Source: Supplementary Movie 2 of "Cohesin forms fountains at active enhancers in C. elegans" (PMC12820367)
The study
The authors cut COH-1, the kleisin subunit of one form of the cohesin complex, in living worms and test what this does to genome folding, gene expression, growth and behaviour. COH-1 carries a cleavage site for TEV protease; a 30 min heat shock at the L1 larval stage switches the protease on.

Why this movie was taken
It is part of the behavioural tests. Worms in which COH-1 has been cleaved (strain PMW828) crawl freely on an agar plate without bacterial food, 20 hours after TEV induction. Supplementary Movie 1 shows the control, strain PMW366, which expresses TEV but has no cleavage site in COH-1. Single grey-scale view of a whole group of worms, dark on a bright background; no fluorescent marker. The methods describe 3 min recordings of young adults at 10 frames per second and 22 °C, but the timing of this file and the exact age of the animals are uncertain. No scale bar or clock.

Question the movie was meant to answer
How do worms with cleaved COH-1 hold their bodies and move on a plate without food?

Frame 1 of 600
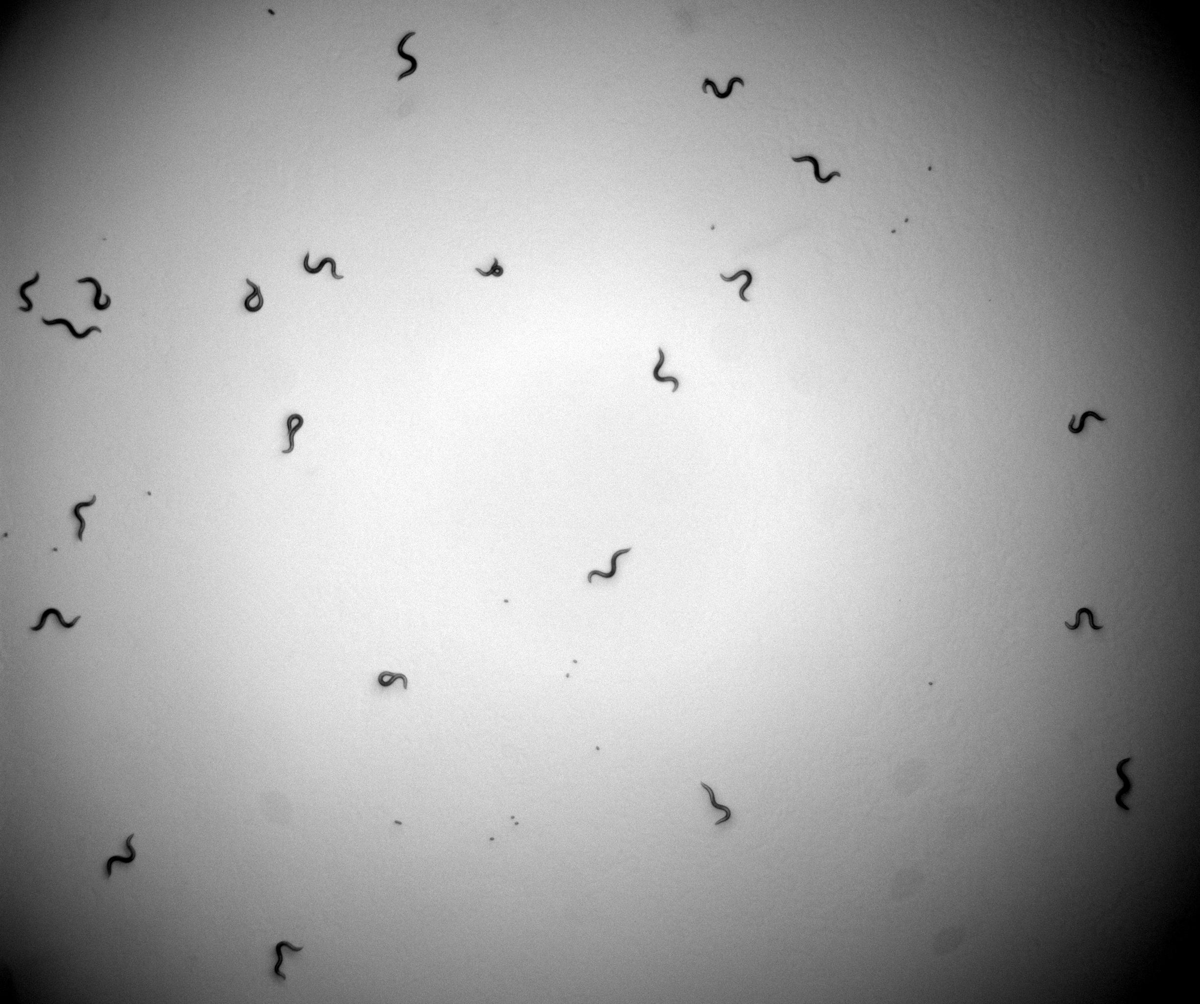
Each animal here is a neuromuscular system that crawls by passing bends along its body. In C. elegans generally, cholinergic motor neurons contract the dorsal or ventral body-wall muscle while GABAergic neurons relax the opposite side, and stretch feedback carries the bend along the worm. Command interneurons choose forward or backward travel. Off food, worms normally search with runs broken by reversals and omega turns, in which the head sweeps round toward the tail.

COH-1 is the kleisin of the main interphase cohesin in somatic cells, which organises chromatin loops, whereas mitosis relies mainly on a different kleisin. Many neurons are already postmitotic at L1, so cutting COH-1 can reveal whether differentiated cells need this cohesin, probably for gene expression. In flies, cutting cohesin in cholinergic neurons disturbs larval crawling without paralysis (PMC2258333). Part of this circuit is still unbuilt, however: the GABAergic VD motor neurons are born only in late L1 or early L2 (PMC5101602), so a fault in completing it is also possible.

The roughly twenty scattered worms still have muscle tone and can form alternating dorsal and ventral bends, since most hold S- or W-shaped postures rather than lying straight or limp. About four, however, have curled so tightly that the body touches or crosses itself, and several others are deeply bent. Such loops could be passing omega turns or persistent coiling from unbalanced muscle drive. One frame cannot separate these, nor show movement; how long the loops last will be informative.

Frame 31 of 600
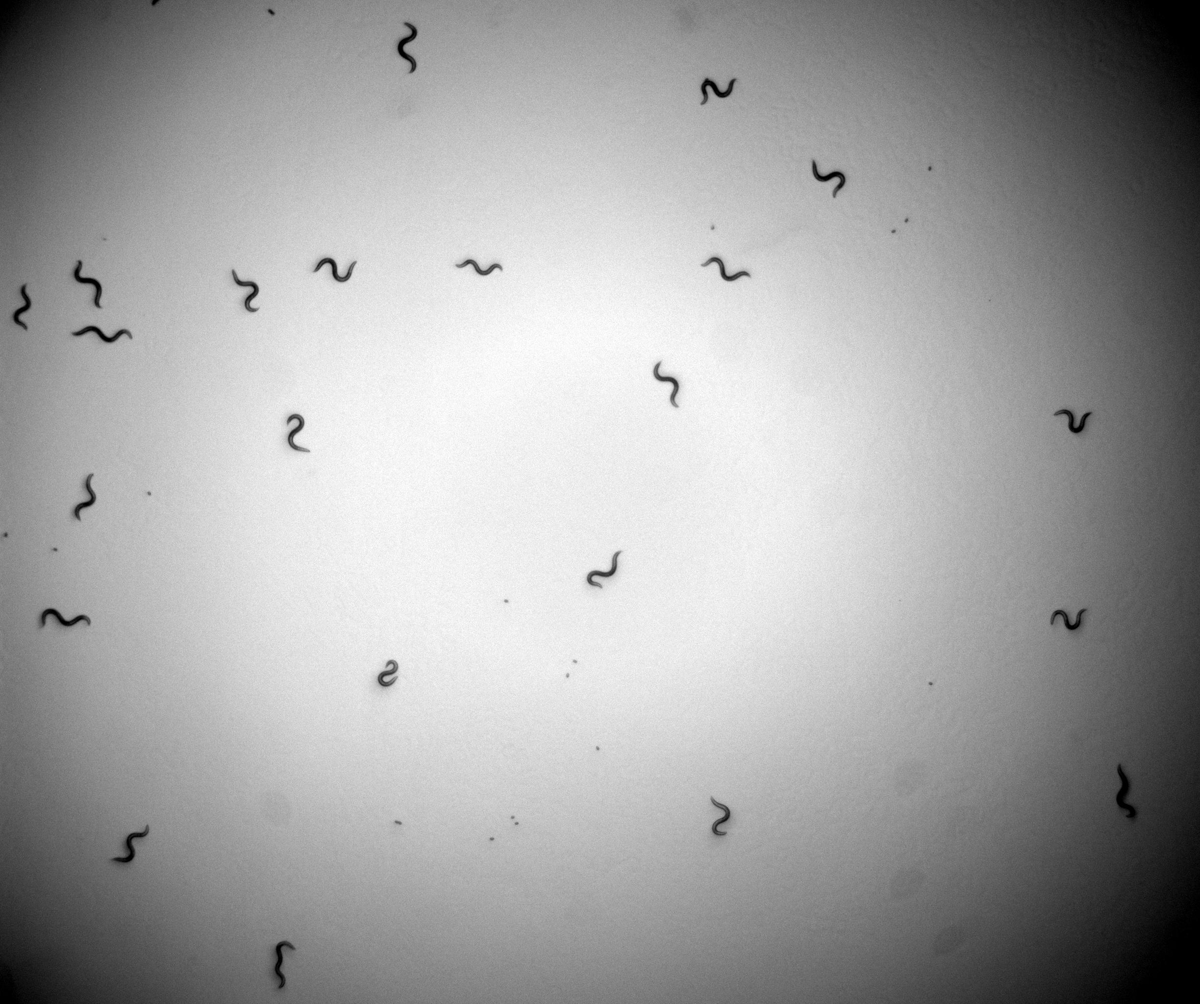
The motor circuit of these worms is cycling, but slowly: alternating bends pass along the body and partly or fully reverse in many animals, as in the worm nearest the top edge, whose S becomes its mirror image, about half a wave cycle in these 30 frames. Worms in the control movie, which express TEV protease but carry an uncuttable COH-1, finish a whole cycle in about 26 frames. Dorsal and ventral muscles must still contract and relax in turn after COH-1 cleavage. Travel is modest: a typical worm moves about a fifth of a body length, against more than half in the control over as many frames, if both films run at the same rate. One worm in the left-hand group manages about half its end-to-end length. Slow waves and deep bends that push sideways probably both cost progress.

All four initial loops open, which argues against locked coils in these animals. Three unwind into S-shaped or shallow waves, as expected when a deep turn resolves. The fourth opens, then folds into a tight S, so strong bending recurs there. Omega turns remain plausible, but heads and tails are not clear enough to confirm them. Exaggerated bending from altered motor drive or stretch feedback is the alternative, and self-contact is rare in the control.

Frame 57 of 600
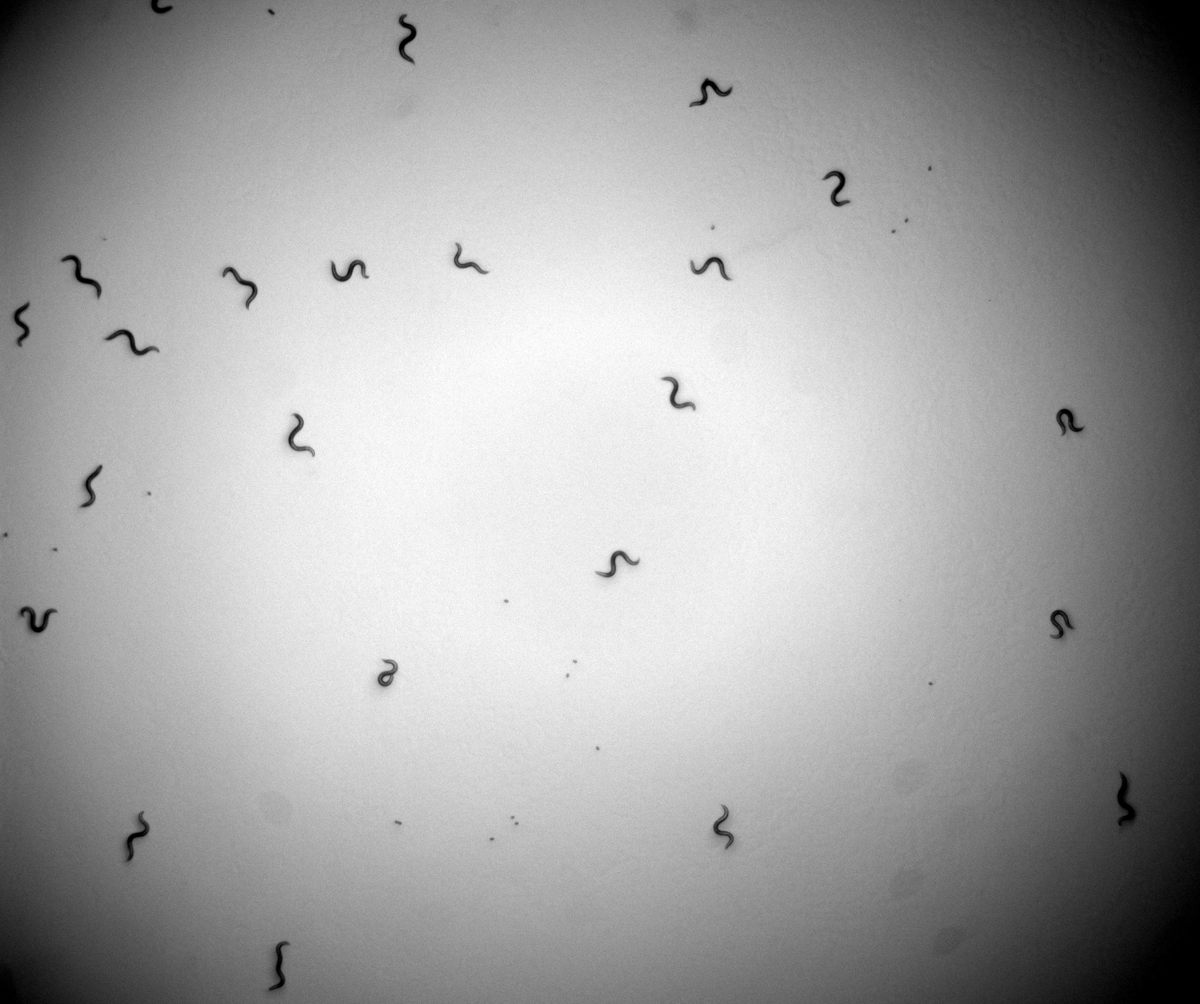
The motor circuit keeps launching bends, and their depth now varies markedly between animals. In the lowest worm of the left-hand group, a bend moves from the leading end toward the trailing end as the body advances, the retrograde wave that drives crawling. It gains nearly half its end-to-end length while its wave deepens into a tight W. A worm above it, with shallower bends, travels about as far, so deep bending does not by itself prevent progress. Elsewhere the wave reverses or deepens with little displacement, notably in the two animals near the right edge, which fold into omega-like shapes.

The fourth looped worm from the start curls one end back against its body without leaving its spot. This recurrence makes a single omega turn less likely and suggests repeated excessive bending, though posture cannot show whether motor drive, opposing inhibition or stretch feedback is at fault. It is one animal, and a sequence of turns remains possible.

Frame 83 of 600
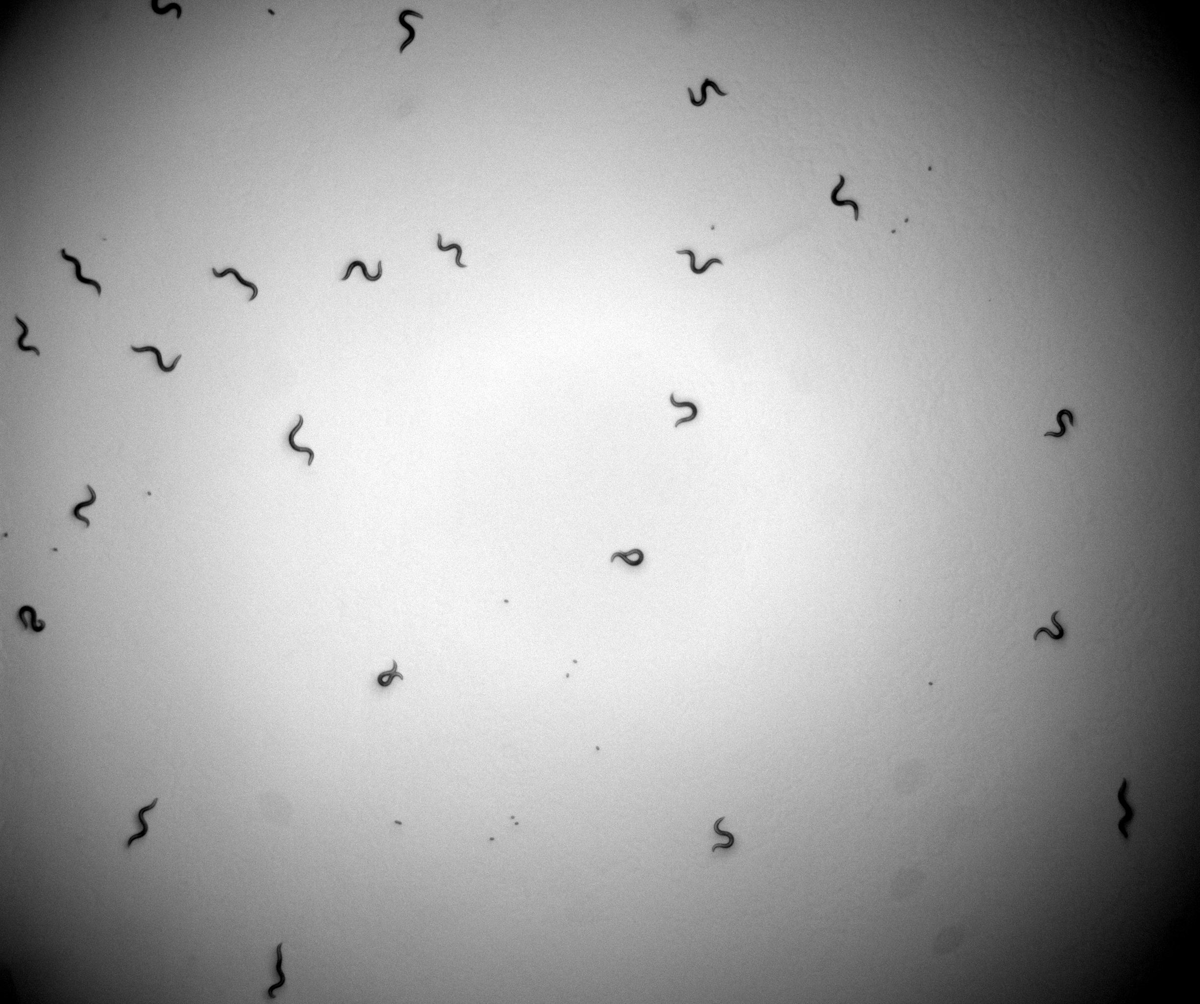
The motor circuits can bend the body past the point of self-contact and still release it, so tight loops here are partly dynamic states. The tightly W-shaped worm near the left edge curls one end onto its body, holds the loop for much of the interval, then begins to loosen. The central worm progresses from an open S to a closed loop, while both omega-like worms near the right edge unfold toward S-shaped waves. The repeatedly looping worm remains coiled in place, though its free end shifts across the body, so it is not paralysed.

A shallower left-hand worm advances roughly half its end-to-end length as its bends pass along it, showing that propagation still produces travel in some animals.

In other C. elegans work, loss of Gαo signalling, which raises acetylcholine release, deepens bends but also makes worms faster and their bends more frequent (PMC549551); the slow waves here do not match that. Loss of the stretch channel TRP-4 makes body bends abnormally deep (PMC4281349), so altered postural feedback is a candidate, while impaired cholinergic transmission can cause coiling. Omega turns remain possible for the briefer loops, less so for the persistent one.

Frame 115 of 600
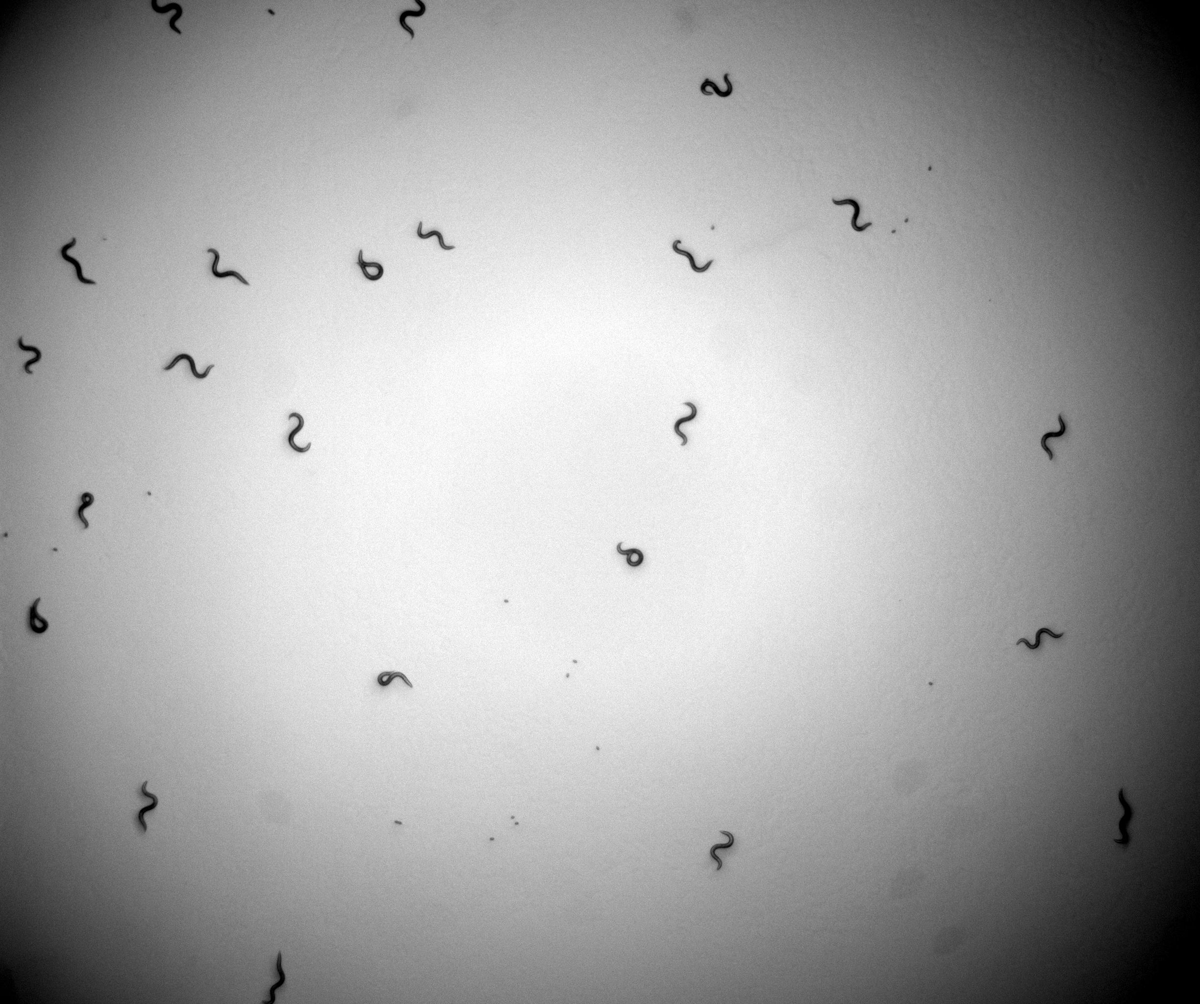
The motor circuit keeps producing bends that overshoot into self-contact, now in more animals. In the left-hand group, one worm's open wave deepens step by step into a closed loop, and another winds one end into a small tight coil while the rest of its body stays S-shaped. Five worms are looped at the end. Such gradual overshoot at one end suggests that the local bend is switched off too late, perhaps through altered stretch feedback or weak opposing inhibition, but omega turns could still explain the new loops.

The central worm stays looped throughout. The repeatedly coiling worm swings its free end but keeps its loop, and the worm at the left edge, whose loosening I noted, coils again. Recurrence in a second animal makes a single turn less likely there.

Propagation remains effective elsewhere: one left-hand worm gains over half its end-to-end length as new bends form at its leading end and pass back. COH-1 cleavage thus has not abolished wave generation; control of bend depth looks more variable.

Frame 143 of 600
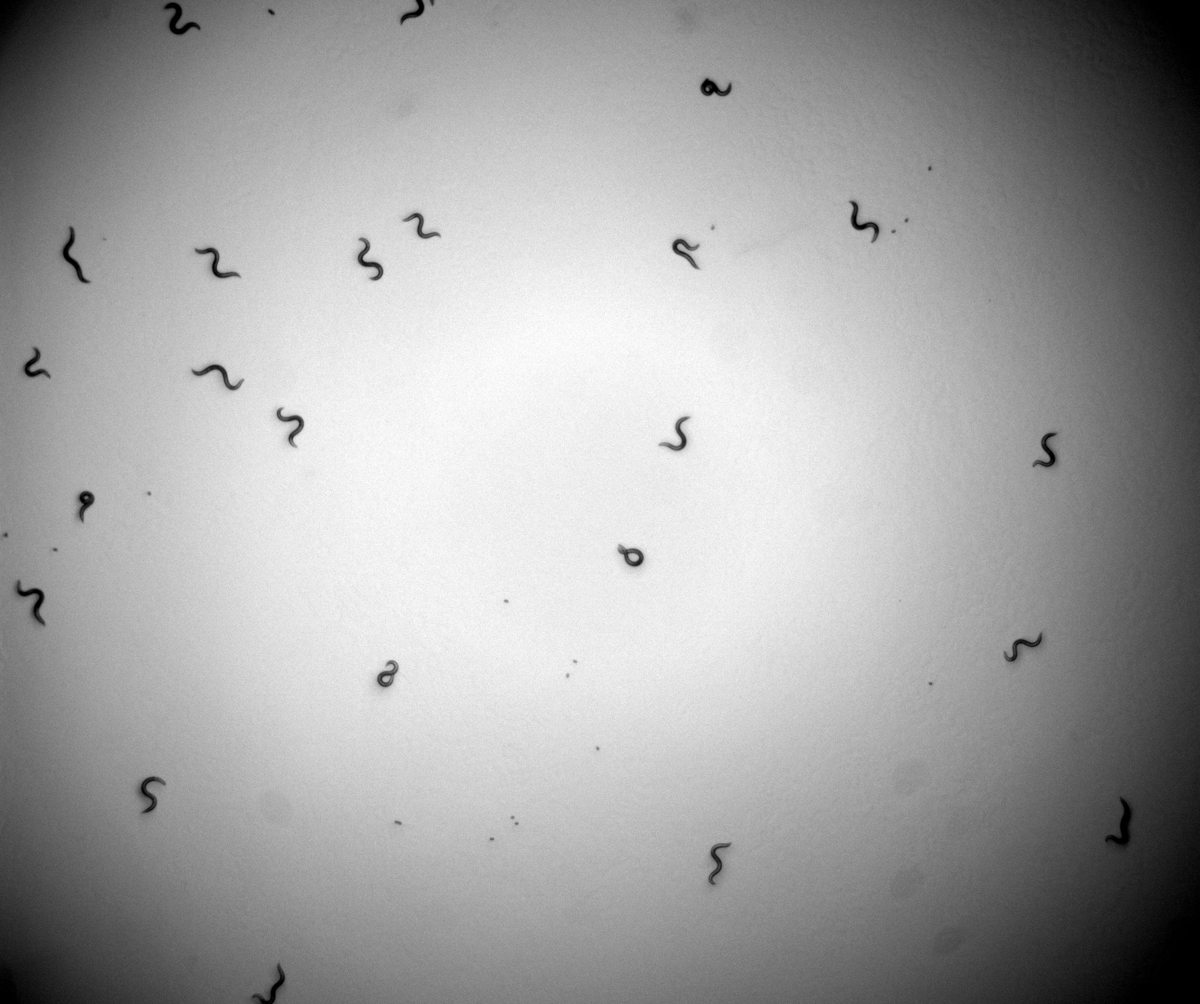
The worms' motor circuits release some self-contacting bends as part of ordinary crawling while holding others, so the coils now look like at least two states. The left-edge worm frees itself early: its loop opens into a W, fresh bends form at its upper end and it moves off that way, as if the deep bend had passed back toward the trailing end. The newly looped worm in the left-hand group also unfolds into an S. In these two, an exaggerated wave is a simpler reading than locked muscle.

Three others stay closed: the central worm, the small coil in the left-hand group, and the repeatedly looping worm. The last folds its free end the opposite way into a figure eight, so opposing muscles still act while one bend persists, probably from failed local release or altered feedback.

Two more animals in the upper right-hand part overbend. One near the top closes a loop at one end. In the other, nearer the centre, the leading end hooks shut and is reopening by the end; this worm had not reversed its travel first, as worms usually do before an omega turn.

Four animals end clearly looped, while a shallower left-hand worm again travels over half its end-to-end length.

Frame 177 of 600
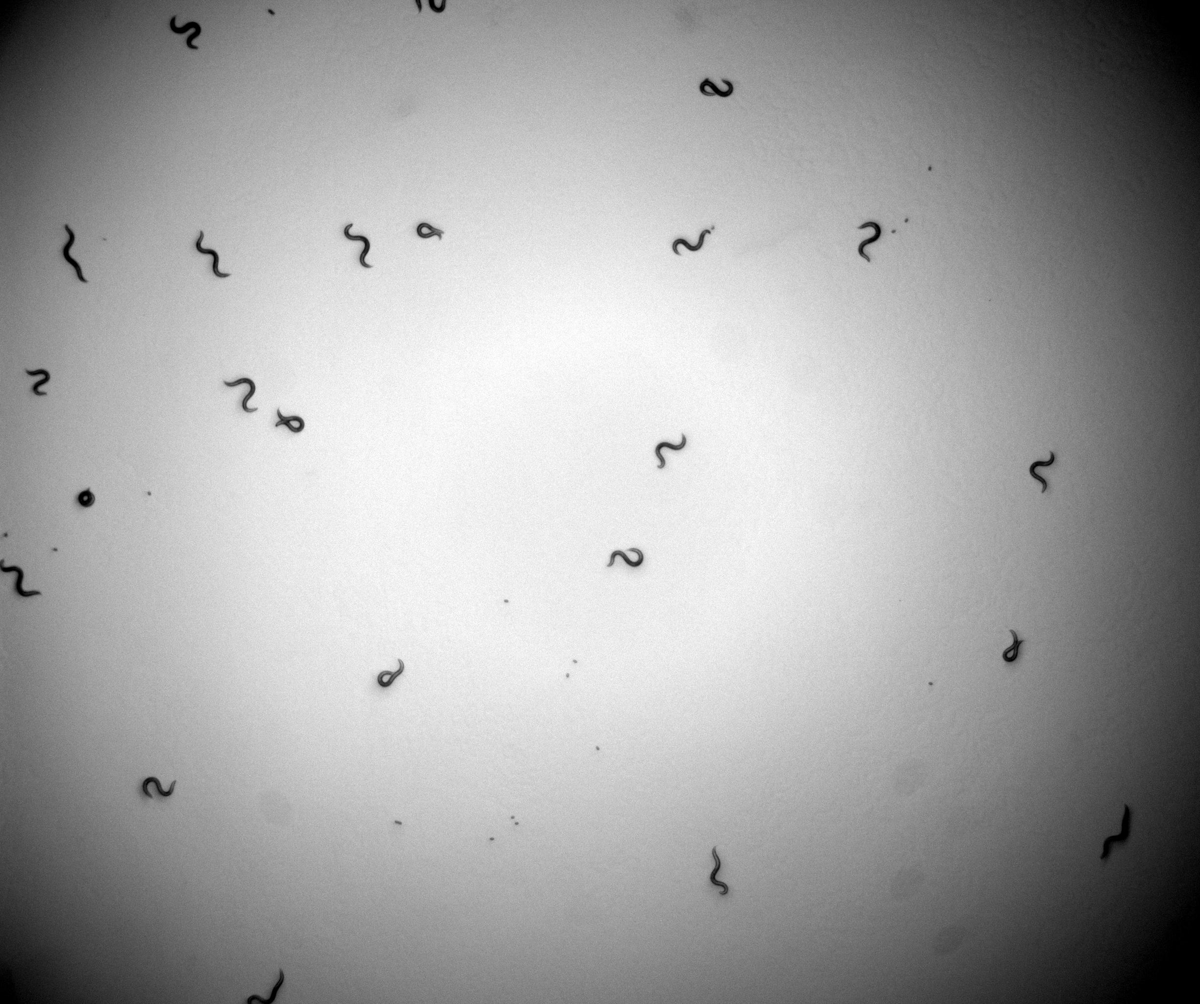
The worms' motor circuits now overbend to both sides of the body, which points to a general excess of bend depth more than to omega turns, since touch-evoked omega turns in C. elegans are made to the ventral side (PMC3614513). The worm near the top folds its free end opposite to its existing loop, making two tight opposed curves.

Three more animals close loops, two in the left-hand group and one near the right edge, and a worm at lower left curls its leading end nearly shut before opening again. In one of the left-hand worms and the right-edge worm, a hook deepens at one end until both ends cross around a mid-body loop, as if an oversized bend were passing along the body. Wave propagation probably survives there, with amplitude poorly limited.

The central worm unwinds, while the repeatedly looping worm straightens its free end but keeps its loop. The small coil instead draws in its remaining straight segment and becomes a ring, so the whole body now takes part in the bend.

A shallow left-hand worm advances about half a body length before deepening its bends, but the shallowest, at upper left, barely moves, so low curvature alone does not ensure travel.

